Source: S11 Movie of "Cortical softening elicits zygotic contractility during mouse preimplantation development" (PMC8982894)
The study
The authors film periodic contractions of the actomyosin cortex in early mouse embryos, measure the surface tension of the cells (blastomeres), and test what cell size, cortex mechanics and the formin Fmnl3, a regulator of actin polymerization, do to them.

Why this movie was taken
It is the long-term follow-up of embryos made to express extra Fmnl3. Both blastomeres of 2-cell stage embryos were injected with mRNA, and filming starts at the 4-cell stage. Left panel: control embryo expressing GFP alone. Right panel: embryo expressing GFP-Fmnl3 (Fmnl3 fused to GFP). Green is the GFP signal, from GFP alone on the left and from the fusion protein on the right; grey is phase contrast. Live imaging, one picture every 3 h, 31 frames, with the clock printed at top left running from 0 h to 90 h. Such fast, seconds-scale contractions cannot be followed at this interval. Scale bar 20 µm.

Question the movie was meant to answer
How does an embryo expressing GFP-Fmnl3 develop over the following days, compared with one expressing GFP alone?

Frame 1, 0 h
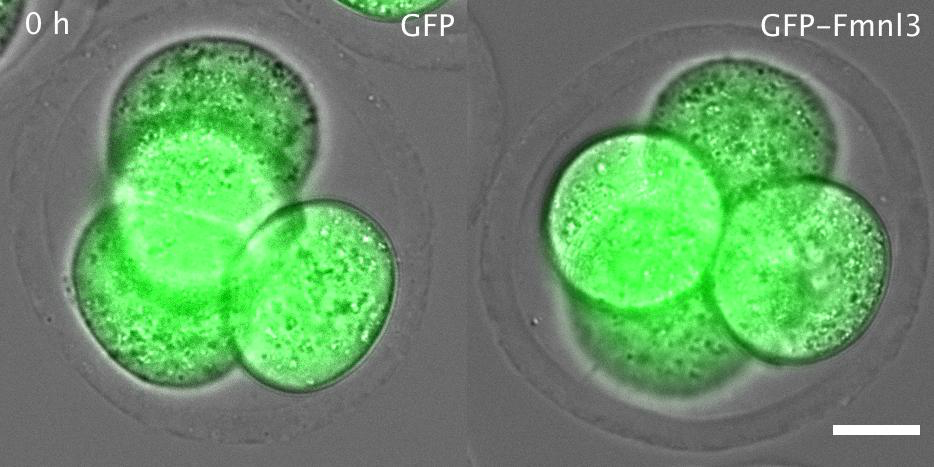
Each embryo is four blastomeres inside its zona pellucida, the glycoprotein shell that confines them. Under each cell's membrane lies an actomyosin cortex whose tension rounds the cell up, while cadherin adhesion holds neighbours together. In normal mouse embryos, compaction begins at the 8-cell stage, when tension rises at the outer surface and falls at cell contacts. Cells then polarize, some are internalized, and the outer trophectoderm pumps fluid to form a blastocyst, usually within about two days of the next (third) cleavage. Fmnl3 elongates actin filaments, so extra Fmnl3 probably alters the cortex; the test is whether cleavage, compaction and cavity formation tolerate that.

Both embryos are now uncompacted: their blastomeres, roughly 40–48 µm across, are nearly spherical and bulge apart at sharp clefts, as expected when surface tension dominates over adhesion. All four cells fluoresce in each embryo, so the injected mRNAs are already being translated and their products inherited by every blastomere. GFP alone fills the control cytoplasm, and GFP-Fmnl3 likewise appears throughout the cytoplasm. No cortical enrichment can be made out: the signal is blurred by overlapping cells and saturated in places, which also prevents comparing expression levels. So far, shape and cell number give no clear sign of an Fmnl3 effect.

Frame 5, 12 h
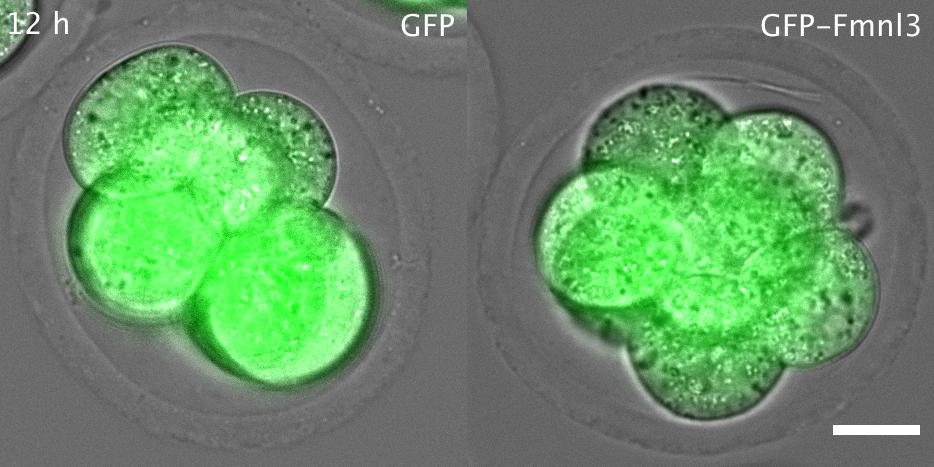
Both embryos are cleaving from the 4-cell toward the 8-cell stage, so extra Fmnl3 has not blocked mitosis or cytokinesis, which itself needs an actomyosin ring. Neither divides through 6 h; by 9 h, smaller daughters have appeared in both. The GFP-Fmnl3 embryo now shows at least six or seven cells, many about 33–35 µm across, as expected when a blastomere's volume halves without growth. The control appears to have fewer cells, and one still about 40 µm wide may be undivided, but overlap prevents a firm count. A lead of a few hours is within ordinary variation between embryos and is not evidence that Fmnl3 speeds division.

The newly divided GFP-Fmnl3 cells were round and loosely joined at 9 h; by 12 h they press together over broader contacts. Adhesion is probably recovering after mitotic rounding, perhaps with the first steps of compaction. Deep clefts remain in both embryos, so neither has compacted.

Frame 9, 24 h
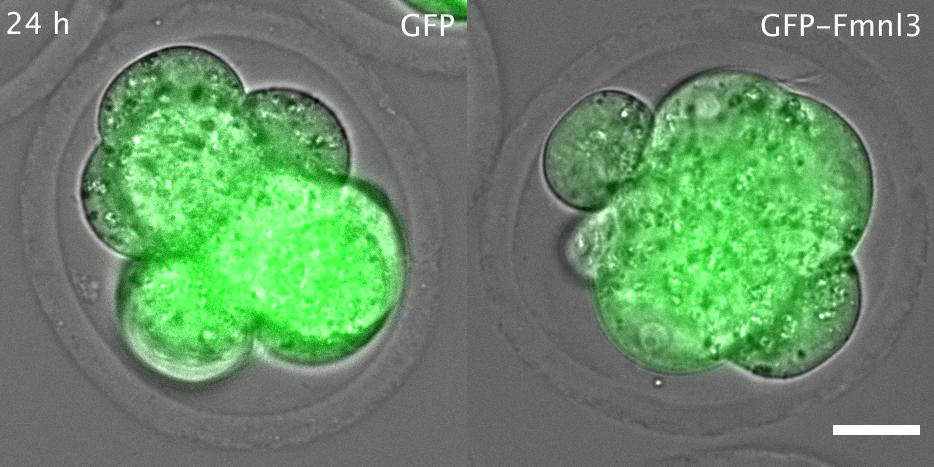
Both embryos compact and then partly loosen, most likely because they are entering the 8- to 16-cell divisions. In the GFP-Fmnl3 embryo, contacts spread from 15 h, and by 18–21 h the blastomeres flatten into a nearly smooth mass. Its cells can therefore still produce the imbalance between outer-surface and contact tension that, in normal embryos, pulls neighbours together. The control's large 40 µm cell is replaced by smaller ones by 15 h, and its clefts become shallower by 21 h, though it compacts less fully. One embryo per condition cannot show whether Fmnl3 causes that difference.

At 24 h, cells bulge out again in both. The GFP-Fmnl3 embryo has a nearly spherical cell about 25 µm across, close to the size expected of a 16-cell-stage daughter. Control cells measuring 31–33 µm still match the 8-cell stage and may be rounding for mitosis, when the cortex stiffens and contacts shrink. Chromosomes are unlabelled, so a failure of adhesion remains possible; re-flattening would argue against it.

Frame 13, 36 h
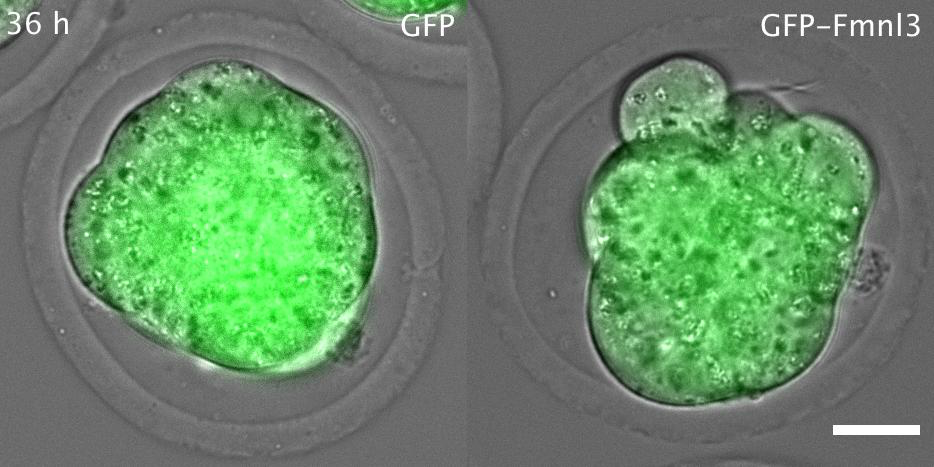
The control embryo now compacts more tightly than before, while the GFP-Fmnl3 embryo recovers more slowly and incompletely, reversing their order at 21 h. Control clefts shrink by 27 h, and from 30 h most cells form one smooth mass. A round cell about 23 µm wide protrudes at 33 h and seems to flatten back by 36 h, a reversible rounding that suggests division or transient loosening rather than permanent extrusion.

The GFP-Fmnl3 cells remain lobed through 30 h, flatten substantially by 33 h, then bulge again, one about 24 µm across. This re-flattening argues against complete adhesion failure. Asynchronous divisions could explain the repeated loosening; alternatively, extra Fmnl3 may be changing cortical tension so that compaction is harder to maintain. Overlap, possible rotation and 3 h gaps prevent following individual cells or separating these explanations. Neither embryo has a clear fluid cavity yet, so trophectoderm function remains untested.

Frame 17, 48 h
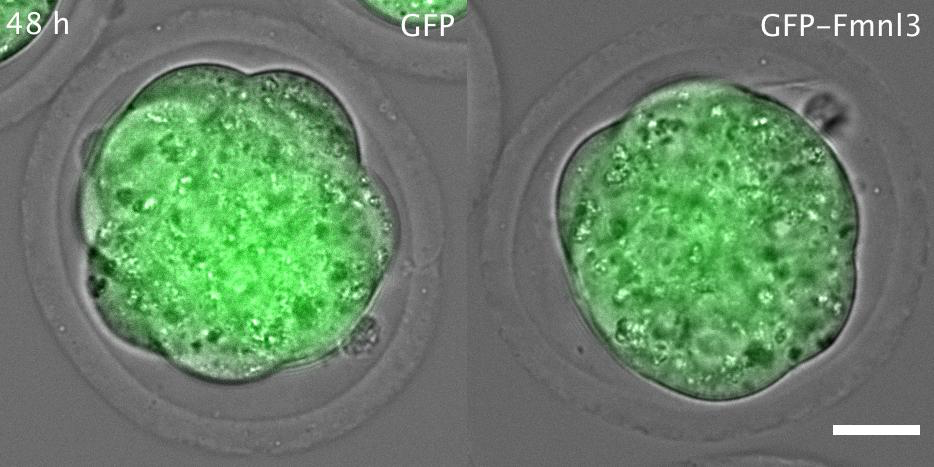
The GFP-Fmnl3 embryo recompacts and this time stays compact: the cells protruding at 36 h flatten into low caps by 39 h. The contour then smooths gradually until 48 h, leaving a rounded mass about 70 µm across. Its cells can therefore still spread their contacts and hold them for hours, which favours transient, probably division-related rounding over a lasting adhesion defect. GFP-Fmnl3 signal has dropped by about a fifth since 36 h and to half or less of its starting level. GFP in the control fades too, so this is probably the general decay of injected mRNA and its protein, with some bleaching. Falling Fmnl3 could be helping compaction, but this movie cannot separate the two.

Control cells bulge modestly from 39 h, with several shallow-clefted lobes at 48 h. These cells may be rounding for the next divisions, but none can be counted. The order of compaction has reversed again, so outline smoothness is a poor measure of an Fmnl3 effect.

Neither embryo shows a clear blastocoel; small round profiles in the GFP-Fmnl3 embryo could be nuclei, vacuoles or early fluid pockets.

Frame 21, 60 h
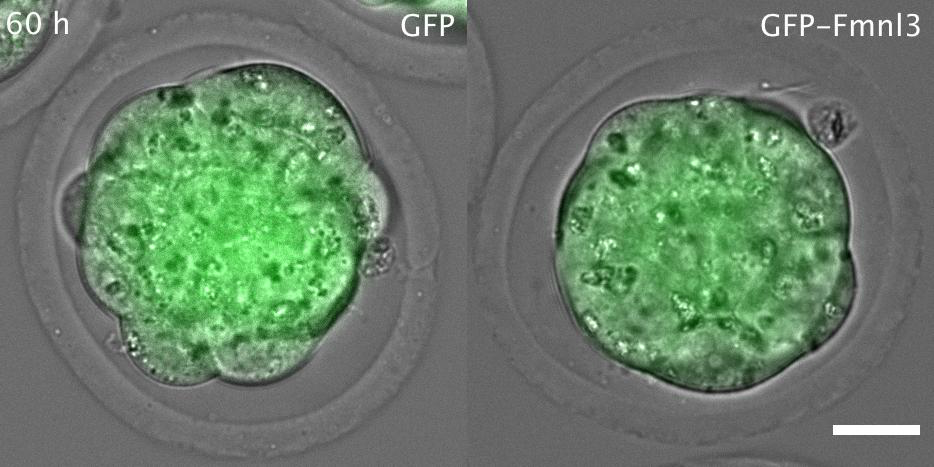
Both embryos remain compacted morulae without a clear blastocoel. Their outer cells still bulge and settle. In the control, a cell about 22 µm across rounds out by 51 h, then spreads back over its neighbours gradually through 60 h, so adhesion is restored over hours, as expected after mitotic rounding, though no division is resolved. A separate pale cap on the control's flank, out of focus, shows at 51, 57 and 60 h; it could be a rounded cell, a bleb or a fluid-filled swelling. The GFP-Fmnl3 embryo stays smooth through 54 h. Two caps, roughly 20 and 14 µm wide, bulge at 57 h and are flattened or out of view by 60 h. The smaller could be a daughter cell or a bleb.

Neither embryo enlarges, so no net fluid gain is evident. The dark arc along the inner edge of an outer cell in the GFP-Fmnl3 embryo at 60 h may be a contact or an early fluid gap. In cultured mouse embryos the third cleavage peaks 48–50 h after insemination (PMC7812486), and most embryos compacted at 72 h have cavitated by 96 h (PMC10978378), roughly two days after that cleavage. Here daughters appeared by 9 h, so both embryos now seem somewhat late. Since the control lags too, culture or imaging conditions may explain it without Fmnl3.

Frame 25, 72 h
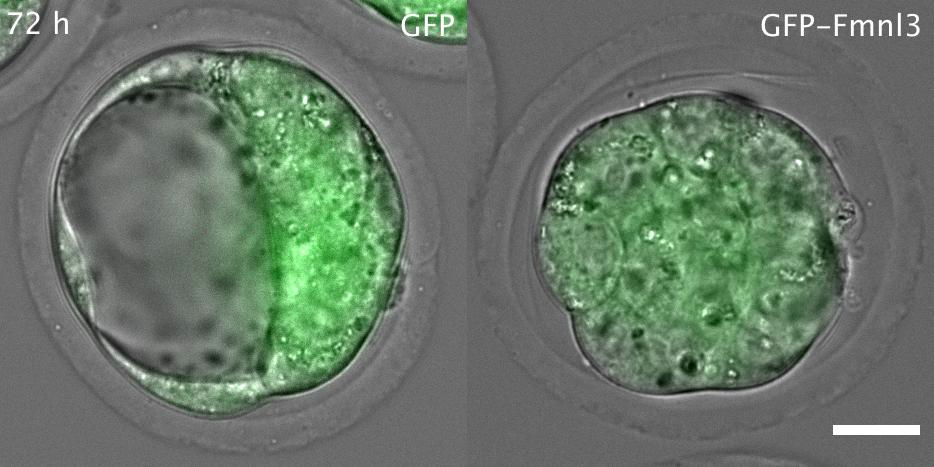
The control embryo has become a blastocyst: its trophectoderm now seals and pumps fluid inward. No in-focus cavity is visible at 63 h. One about 20 by 25 µm lies just under the surface at 66 h, on the flank where the pale cap had bulged, then grows to about 40 by 59 µm at 69 h and 48 by 68 µm at 72 h. In mouse embryos, Na⁺/K⁺-ATPase drives ions inward, water follows, and tight junctions hold the pressure. The off-centre cavity stretches the mural trophectoderm into a thin sheet and leaves the inner cell mass, with its polar covering, at the opposite side. Embryo width rises to about 80 µm, nearly filling the zona, as its clefts smooth out.

The GFP-Fmnl3 embryo stays a compacted, lobed morula about 70 µm across. Round profiles inside it may be cells, nuclei or vacuoles, and the arc at 60 h did not become a cavity. The control shows that these conditions permit cavitation, though it was late itself, so they may slow both embryos without explaining the gap between them. Fmnl3 might impair sealing, pumping or cell cycle progress, but a single embryo may simply be late.

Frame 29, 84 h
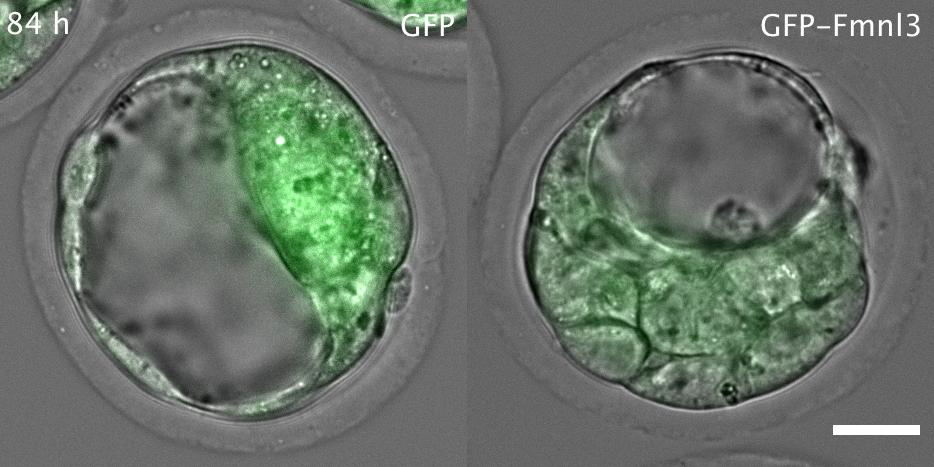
The GFP-Fmnl3 embryo now becomes a blastocyst, so its trophectoderm can seal and pump. At 75–78 h it has no large cavity, but the contacts between its cells stand out as pale seams, with small dark wedges where cells meet. Fluid may be prying contacts apart: in mouse embryos, microlumens at cell contacts coalesce over 2–3 h (PMC6912163). A focus change could also sharpen contacts. Several outer cells are still about 25 µm across at 78 h, as large as cells that rounded up at 24–36 h, hinting at few recent divisions. A cavity about 33 µm wide appears by 81 h and reaches roughly 42 by 54 µm at 84 h, stretching one wall thin and leaving a thick cell mass opposite. Embryo width rises from about 70 to 78 µm. The cavity comes about 15 h after the control's but swells at a similar pace, pointing to a delay rather than a lasting sealing or pumping failure. The round body about 11 µm wide at the cavity's edge may be a fragment or a dying cell.

The control blastocyst collapses and recovers: two mural cells bulge into its cavity at 75 h, the cavity is small at 78 h as the embryo shrinks from about 84 to 68 µm, and it refills to 81 µm by 84 h. In other blastocysts, mitotic rounding can loosen tight junctions and let fluid escape; these cells may have done so. Resealing follows within hours.

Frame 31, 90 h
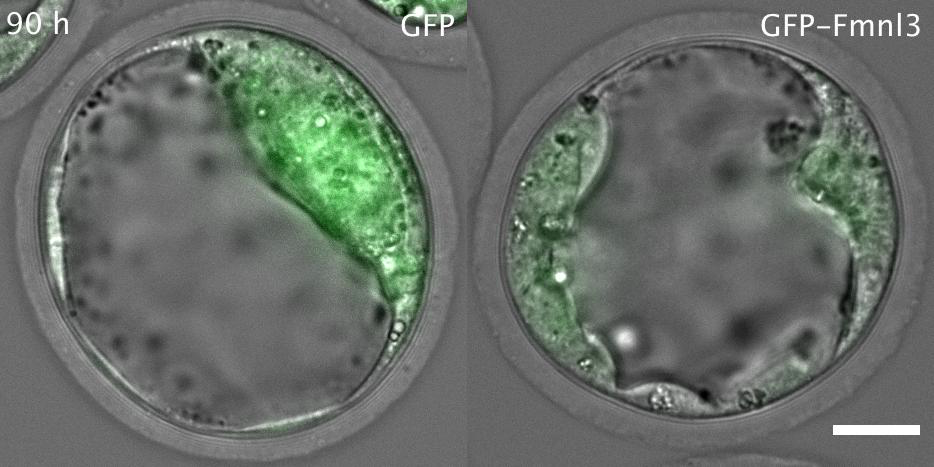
The GFP-Fmnl3 embryo catches up: fluid opens a second space inside it, which apparently joins the first, and it reaches an expanded blastocyst. By 87 h, fluid fills a space about 53 µm wide within the former thick cell mass, leaving a bridge of cells between two cavity profiles. The first profile shrinks meanwhile, from about 43 by 53 to 33 by 46 µm, so fluid may be passing between connected spaces, though a change of viewing plane could also do this. By 90 h the bridge is absent from this plane and one large cavity remains, with cell masses on opposite walls near where the bridge was anchored. The bridging cells probably lost their contacts and retracted, though rotation could hide them. In normal mouse embryos, several fluid pockets form and coalesce into one cavity (PMC6912163), usually while they are still small. Embryo width rises from 78 to about 90 µm, so pumping and sealing work. The mass at 84 h was therefore not a settled inner cell mass, and none is clearly identifiable now.

The control expands from 81 to about 89 µm, its mural trophectoderm thinning and its inner cell mass forming a flatter lens beneath polar trophectoderm. Thus this GFP-Fmnl3 embryo develops to blastocyst, albeit later; one pair cannot attribute that delay to Fmnl3.

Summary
A mouse embryo builds a blastocyst by dividing without growth, pulling its cells together through cortical tension and adhesion, then sealing an outer trophectoderm that pumps fluid inward. At 0 h both embryos are four round, loosely joined blastomeres. New, smaller daughters appear by 9 h. The GFP-Fmnl3 embryo compacts by 18–21 h, bulges again at 24 h and stays mostly smooth from 39 to 54 h; the control compacts most strongly at 30–36 h. Outer cells in both repeatedly round up and flatten back, probably around divisions, which the movie does not resolve.

The control cavitates at 66 h, collapses by 78 h and refills by 84 h. The GFP-Fmnl3 embryo has no large cavity at 78 h, though its cell contacts show as distinct seams, perhaps filling with fluid. It has a cavity by 81 h and a second cavity profile at 87 h. By 90 h a single cavity is visible and both embryos are about 90 µm wide, filling the zona. The control has a clear inner cell mass; the GFP-Fmnl3 embryo does not show one in this plane.

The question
Partly answered. The embryo expressing GFP-Fmnl3 cleaves (9–12 h), compacts (18–21 h, then 39–54 h), cavitates (81–84 h) and expands to a blastocyst (90 h). Extra Fmnl3 at this dose therefore does not prevent these steps. Its cavity appears about 15 h after the control's (66 versus 81 h; compare 72 h), and its cell arrangement at 90 h is less typical. With one embryo per condition, neither difference can be assigned to Fmnl3. The fusion protein's signal also falls to half or less by 48 h, much as GFP fades in the control, so later stages may experience little extra Fmnl3. Cell fates, cell numbers and fast contractions are not measured, so normal lineage formation remains unproven.

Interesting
1. In the GFP-Fmnl3 embryo a second fluid space opens within the thick cell mass at 87 h while the first cavity's profile shrinks, and two cell masses face each other at 90 h. Its inner cells may be scattered, few or out of plane. Confidence is high for two cavity profiles, moderate that they were separate spaces, and low for an inner cell mass defect. Z-stacks with CDX2, SOX2 and junction staining in many embryos would test it.

2. The control blastocyst collapses just after two mural cells bulge into the cavity (75–78 h), then refills. Mitotic rounding may break the seal; contraction or light damage could also. The collapse is certain, the cause a guess. Faster imaging of chromosomes, ZO-1 and a fluid tracer, at varied light doses, would separate these.

3. The GFP-Fmnl3 embryo's contacts sharpen into seams at 75–78 h, just before its cavity appears, and some outer cells are then still about 25 µm across. Late cavitation may reflect slow cell cycles rather than poor pumping: few, large cells would reach the fluid-pumping stage late. Confidence is moderate for the seams being fluid, low for the cell-cycle cause. A fluid tracer with a nuclear marker, in many embryos with and without extra Fmnl3, would test both. The two GFP signals fade at nearly the same rate from 45 to 66 h (halving in about 32–33 h), so faster loss of the fusion protein is not supported as an explanation over that period.

